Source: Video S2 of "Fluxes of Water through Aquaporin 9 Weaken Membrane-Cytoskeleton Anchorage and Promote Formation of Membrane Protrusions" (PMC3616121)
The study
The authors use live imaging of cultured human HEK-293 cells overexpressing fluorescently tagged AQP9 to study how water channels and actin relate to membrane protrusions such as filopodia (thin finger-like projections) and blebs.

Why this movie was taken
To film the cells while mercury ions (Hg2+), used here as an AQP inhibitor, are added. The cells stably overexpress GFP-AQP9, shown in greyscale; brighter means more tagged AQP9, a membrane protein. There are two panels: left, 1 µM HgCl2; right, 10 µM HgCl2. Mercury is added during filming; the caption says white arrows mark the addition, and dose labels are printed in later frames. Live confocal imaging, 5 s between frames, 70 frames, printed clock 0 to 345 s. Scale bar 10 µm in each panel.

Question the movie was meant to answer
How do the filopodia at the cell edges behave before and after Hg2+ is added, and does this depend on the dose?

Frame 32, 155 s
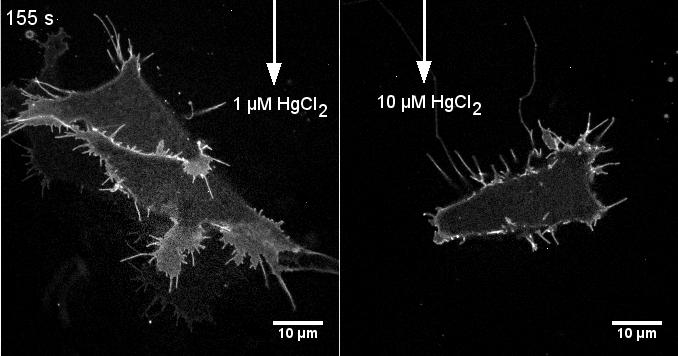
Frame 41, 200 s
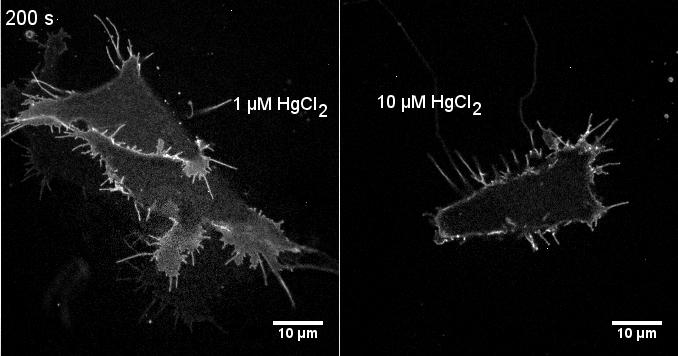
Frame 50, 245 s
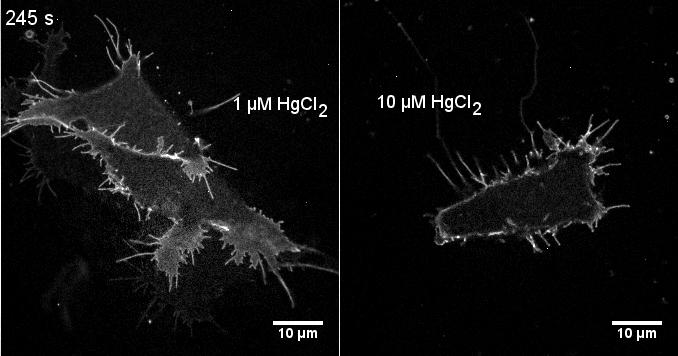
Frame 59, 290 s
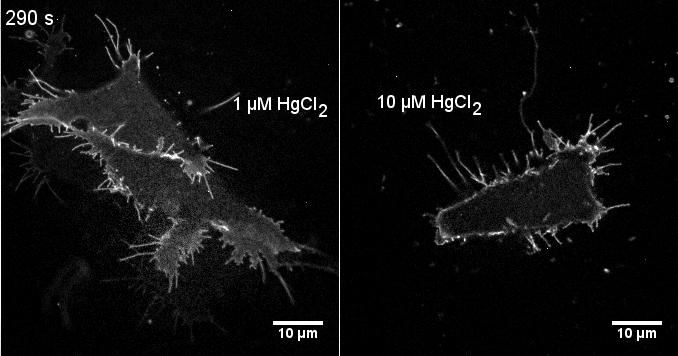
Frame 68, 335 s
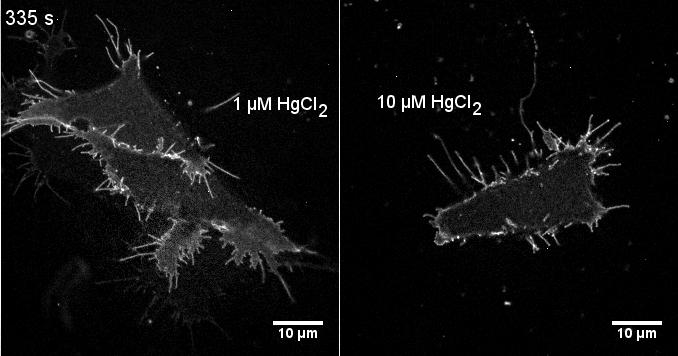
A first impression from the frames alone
Dim cells extend long filopodia after mercury while bright cells beside them stall. Seen: two dim neighbours with short spikes early on extend filopodia from fixed roots after addition, one from about 155 s (about 7 µm in all) and one from about 200 s (about 5 µm). The bright cells in the same bath are nearly still by about 180 s. This argues against a general block of actin assembly at 1 µM. Inference: low expressers may depend less on AQP9, bind less Hg2+, or even be stimulated, since growth becomes obvious only after addition. Dimness could instead reflect focal depth, and growth could be coincidental.

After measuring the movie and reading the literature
Faint cells grow long filopodia after mercury
In one film, after 1 µM mercury was added, most thin projections on the brightly labelled cells froze within about a minute, while some projections on three faintly labelled neighbours kept growing, several of them to well over their starting length.

What the finding most needs is missing: a long buffer-only film, a z-stack, an independent marker of expression and a second field. The count is one field, one addition, three faint cells.

The movie was made to show that mercury quiets AQP9-linked filopodia, and for brightly labelled cells it does. In the 1 µM panel most bright filopodia stop between about 170 and 200 s. Bright tips that extend over 110 s fall from 14 of 59 and 9 of 62 before addition to 3-10 of 72-85 after.

The faint neighbours differ. All three, including one the first reader missed, extend filopodia after addition. Seven chosen filopodia on two cells all lengthened, the longest from 3.4 to 10.7 µm, bending outward within about 15 s of the arrow; others began 50 to 100 s later. Because these were chosen, I also counted all detected tips. Faint tips extending were 6 of 31 and 4 of 24 before, and 9 of 31 rising to 16 of 36 after; retracting or moving tips fell from 10 of 31 and 10 of 24 to 2-7 of 31-36. So faint cells clearly extend more often than bright ones after addition, but their own early increase is small, and less retraction is part of the net growth. Ridge length agrees in the first window, 26 µm gained against 9 lost, and hardly in a later one, 21 against 18. A cruder area measure showed no rise in the left cell and late net loss in the bottom cell.

Focus drift is unlikely: tips advance at different times and bright filopodia keep their length. Still, two faint bodies fade faster than bright ones, so some focal change or flattening is possible; that should hide tips, not lengthen them.

What is seen, then, is that 1 µM mercury did not stop filopodial extension in these three cells. The paper's statement that dynamics decreased instantly passes over them, and no figure opened shows them. Whether mercury, handling or chance caused the growth is untested; the buffer control lasts 24 s. Whether AQP9 amount matters is weaker still: brightness mixes expression, depth and position, and one bright junctional filopodium also lengthened. Growth of 1 to 2.8 µm/min is ordinary beside 53 nm/s for myosin X filopodia.

I found no report of this. A mixed culture of expressing and non-expressing cells with a membrane dye and z-stacks, in buffer or mercury for five minutes, would settle it.

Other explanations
1) Focus drift revealing existing filopodia (about 8%): against, tips move outward with different onsets, three bright filopodia hold length (5.9-6.1, 11.6, 2.3-2.6 µm from 160 s) and one debris spot keeps its width within 2.0-2.4 px. For: bottom and top dim bodies fade faster (18 to 11, 35 to 17) than the bright body (69 to 57), and that debris spot dims (247 to 134), so a small focal change is not excluded; yet fading should hide tips. 2) Coincidental growth (about 30%): for, staggered onsets, 4/24-6/31 dim tips already extending before; against, three cells together and seven long traces. 3) Response to handling or flow (about 15%): untested. 4) Delayed or weaker local Hg2+ around the lower cells (about 15%): could spare them but not itself start growth; still growing at 345 s. 5) Phototoxicity in brighter cells (about 5%): the prompt stop at addition in both panels argues against. 6) AQP9-dependent mercury sensitivity (about 20-25%): fits the brightness order, untested. These are not mutually exclusive.

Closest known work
Nearest: PMC3616121 (source, text passages and figures opened): same movie; reports arrest; left as new is continued or increased extension in 3 of 3 dim neighbours. PMC7472438 (opened passages): another aquaporin blocker, HAuCl4, inhibits platelet filopodia; it also notes HgCl2 is nonspecific and activates AQP6; no expression dependence, no elongation. PMC5651867 (opened passages): myosin X filopodia extend at 53 nm/s (3.2 µm/min), so 1-2.8 µm/min here is ordinary. PMC9414478 (abstract only): filopodia respond to calcium entry, a possible off-target route. PMC2682576 (abstract only): durable extensions need actin filaments.

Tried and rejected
Area gain/loss masks did not separate the groups in the bottom and left dim cells (bottom gained 3.6 but lost 4.9 µm² per 20 s late; left gain did not rise); noise-limited at fading edges, but this went against the claim and is reported. First-gap tip tracing broke on thin filopodia and was replaced by a last-supported-position trace. Kymograph lines left5, top2 and top3 crossed other structures or the clock and were dropped. Bright W trace after 290 s is confused by neighbours. Ten literature searches found no report of mercury-induced filopodial elongation or expression-dependent arrest; they cover only open titles and abstracts.

